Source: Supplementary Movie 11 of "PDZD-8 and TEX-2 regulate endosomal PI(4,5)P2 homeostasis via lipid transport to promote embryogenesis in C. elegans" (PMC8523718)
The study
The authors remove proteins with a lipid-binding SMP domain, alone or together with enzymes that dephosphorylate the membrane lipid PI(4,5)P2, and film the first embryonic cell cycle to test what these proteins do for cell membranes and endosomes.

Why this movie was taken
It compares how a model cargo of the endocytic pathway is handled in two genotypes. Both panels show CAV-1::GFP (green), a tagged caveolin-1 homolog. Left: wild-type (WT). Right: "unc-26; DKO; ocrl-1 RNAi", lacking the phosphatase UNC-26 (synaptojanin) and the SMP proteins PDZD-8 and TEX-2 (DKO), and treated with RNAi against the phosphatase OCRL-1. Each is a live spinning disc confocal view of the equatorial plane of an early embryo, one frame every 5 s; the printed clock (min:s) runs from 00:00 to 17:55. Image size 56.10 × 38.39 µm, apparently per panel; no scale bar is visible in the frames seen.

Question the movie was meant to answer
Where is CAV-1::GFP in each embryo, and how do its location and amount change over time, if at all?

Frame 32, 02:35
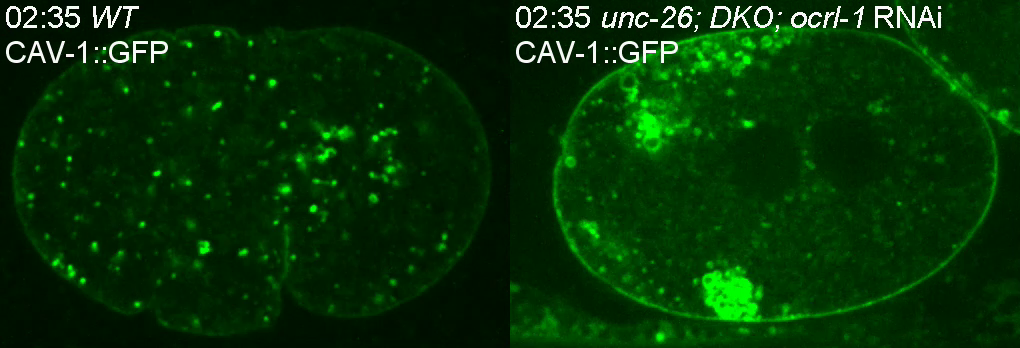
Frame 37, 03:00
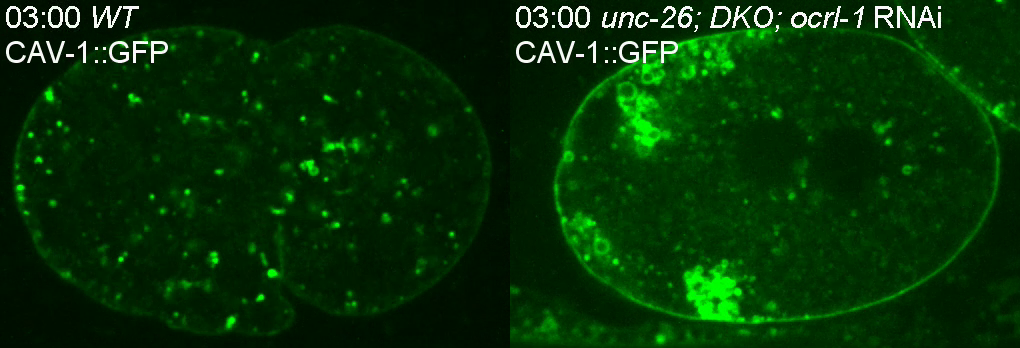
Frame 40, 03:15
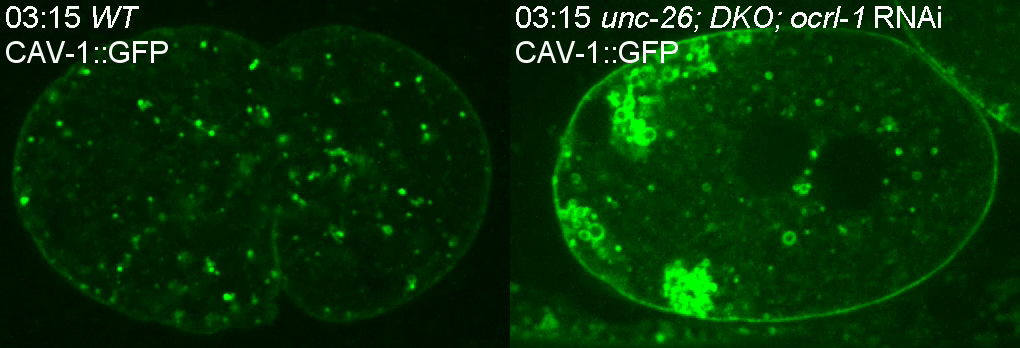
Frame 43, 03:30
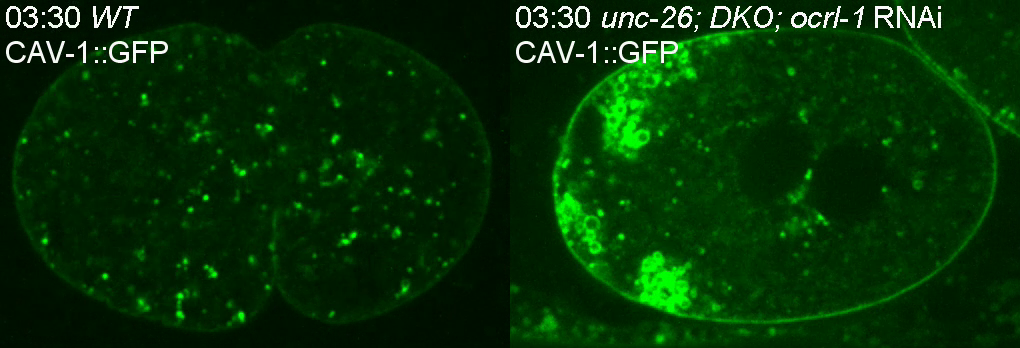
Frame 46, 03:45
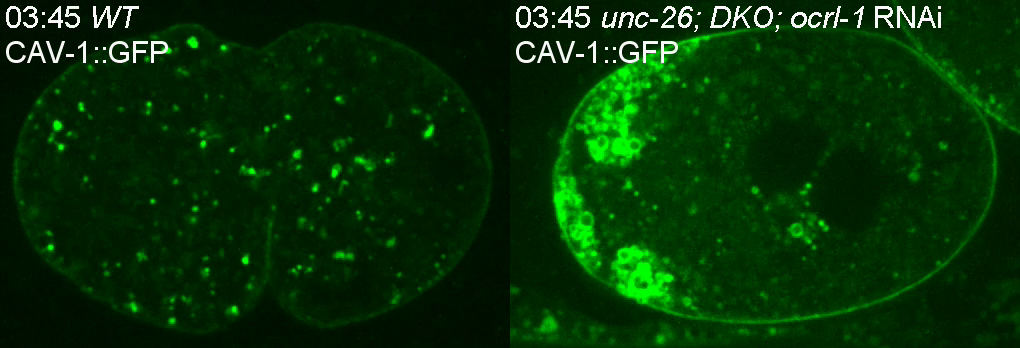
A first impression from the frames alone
Enlarged CAV-1 compartments converge into an anterior cap while small vesicles stay distributed. Seen: separate cortical clusters slide poleward from both flanks after 02:35, reach about 10–13 µm/min, slow near the pole and pack into one cap by 07:35. Small puncta remain through the cytoplasm. The main movement coincides with pronuclear meeting and rotation. Known: anterior actomyosin flow polarizes worm zygotes. Inference: cortical coupling sorts stalled compartments by size or surface identity and could bias their inheritance to the anterior daughter. The late timing suggests either prolonged flow or actomyosin recruited by the compartments themselves.

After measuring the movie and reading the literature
Swollen endosomes gather at the embryo's front
In two filmed worm embryos that cannot clear a membrane lipid from endosomes, swollen endosomes near the surface slide together toward the front end, and in the one where myosin was visible, myosin moved with them.

What could not be shown comes first. Nobody blocked cortical flow in these embryos, the CAV-1 movie has no myosin channel, and the one embryo with visible myosin carries it on the vesicles as well. Whether the contractile cortex tows the vesicles, or their own myosin moves them, is untested.

What is seen is clear. In the depleted CAV-1 embryo, separate patches on both flanks slide along the cortex and merge at the anterior tip; signal within 12 um of it rises from about 5% to nearly all. The lower patch peaks at 12-13 um/min and the upper near 7, confirmed by a second method. The outline hardly shifts and no frames repeat. A second embryo of this genotype, with a lipid marker and myosin, also converges near pronuclear meeting, but more slowly, and its patch then slides off the pole. Convergence is thus 2 of 2, a stable polar cap 1 of 2. The wild-type and matched control embryos, one each, lack it.

Size sorting is not established: detectors failed in the dense cap, and a large ring sits beside the pronuclei.

In the myosin embryo, vesicle and myosin velocities agree locally (r=0.88, above every one of 2000 shifted controls), though agreement falls to 0.28 after frame 60. The deciding comparison went partly against the first reader: myosin away from vesicles moved only 1.5-2.5 um/min, like control, while myosin on vesicles moved 4.0-6.6. Those off-vesicle samples are few and lie where vesicles are sparse. The myosin domain also narrowed from 30 to 10 um while the control ranged from 22 to 30, but vesicles contaminate that band. Slow posterior drift of central cytoplasm fits return flow only loosely in time.

The source paper outlines these clusters in Figs 4a and 8a and says vesicles gather at the periphery and absorb myosin; it does not analyse movement. Supplementary Fig. 9a shows a looser anterior bias in the same genotype, and Fig. 7f shows several clusters, not one anterior cap, in related genotypes. The images of Supplementary Fig. 4 were not reached. An opened earlier study already found early endosomes anteriorly enriched with myosin, dependent on NMY-2 and PAR-3. What remains new is live tracking of swollen lipid-laden endosomes in two embryos. The likeliest account is actomyosin-based movement, a strong case of a known behaviour. Biased inheritance cannot be judged here, since the furrow retracts in both embryos.

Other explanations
1. Myosin on the vesicles drives or strengthens the movement (about 35% as main engine, rising after). For: only vesicle-associated NMY-2 is fast; lower-flank NMY-2 75% extent falls from 29.8 um (frame 29) to 9.5 (61), control 23.6 to 23.6 with values of 22.4-30.1 between. Against: 1 embryo each; vesicles enter the measured band; the PI(4,5)P2 extent at frame 61 reads 20.3 against 8.7 at frame 53, so this measure is unstable as the cap moves; control NMY-2 is faster than depleted (2.4-2.5 against 1.3-1.5) in frames 52-78; the paper reports transient NMY-2 recruitment of about 10 s. 2. Microtubule/dynein transport (about 10%): the cap forms away from the centrosomes; no microtubule test. 3. Local endocytosis adding vesicles anteriorly (about 5% as main cause): continuous tracks go against it. 4. Bulk cytoplasmic streaming (about 3%): central drift is slow and mostly opposite. 5. Drift, focus or rotation (about 2%): outline nearly fixed, both flanks approach one point.

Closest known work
Nearest opened: PMC1876258 (passages). Wild-type EEA-1 early endosomes become anteriorly enriched in the first cycle, coincide with the NMY-2 domain, and lose asymmetry in par-3 mutants and nmy-2 RNAi; authors suggest anterior movement of the actomyosin cortex. Same: direction, timing near pronuclear migration, myosin association, centrosomal pool. Different: early endosomes, largely fixed embryos, and live cortical puncta at rotation without directional bias. Left as new: live tracks and speeds of swollen CAV-1/PI(4,5)P2 vesicles converging, in 2 embryos. PMC8523718 (source, opened): shows the clusters, not their transport. Not opened, abstract openings only: PMC6679585 (anterior PIP2 structures are filopodia), PMC3335856 (RAB-5 supports PAR polarity), PMC5354522 (RhoA oscillator prevents cortical collapse).

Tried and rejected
Size sorting by DoG blobs and ring templates: detectors fail in the packed cap; the DoG numbers even give smaller anterior objects (median 0.75-1.19 um against 1.19), so no size claim. First velocity comparison: r=0.14, noisy. Claim that depleted cortex as a whole flows faster than control: withdrawn after a check. Early lower-flank velocities in Movie 4 point away from the tip (PH -1.5, NMY-2 -3.2, frames 15-28), so convergence starts later. Extent after frame 69 discarded because the cap had moved to the other flank. Control upper flank is contaminated by label text. Movie 3 kymographs read by eye only.

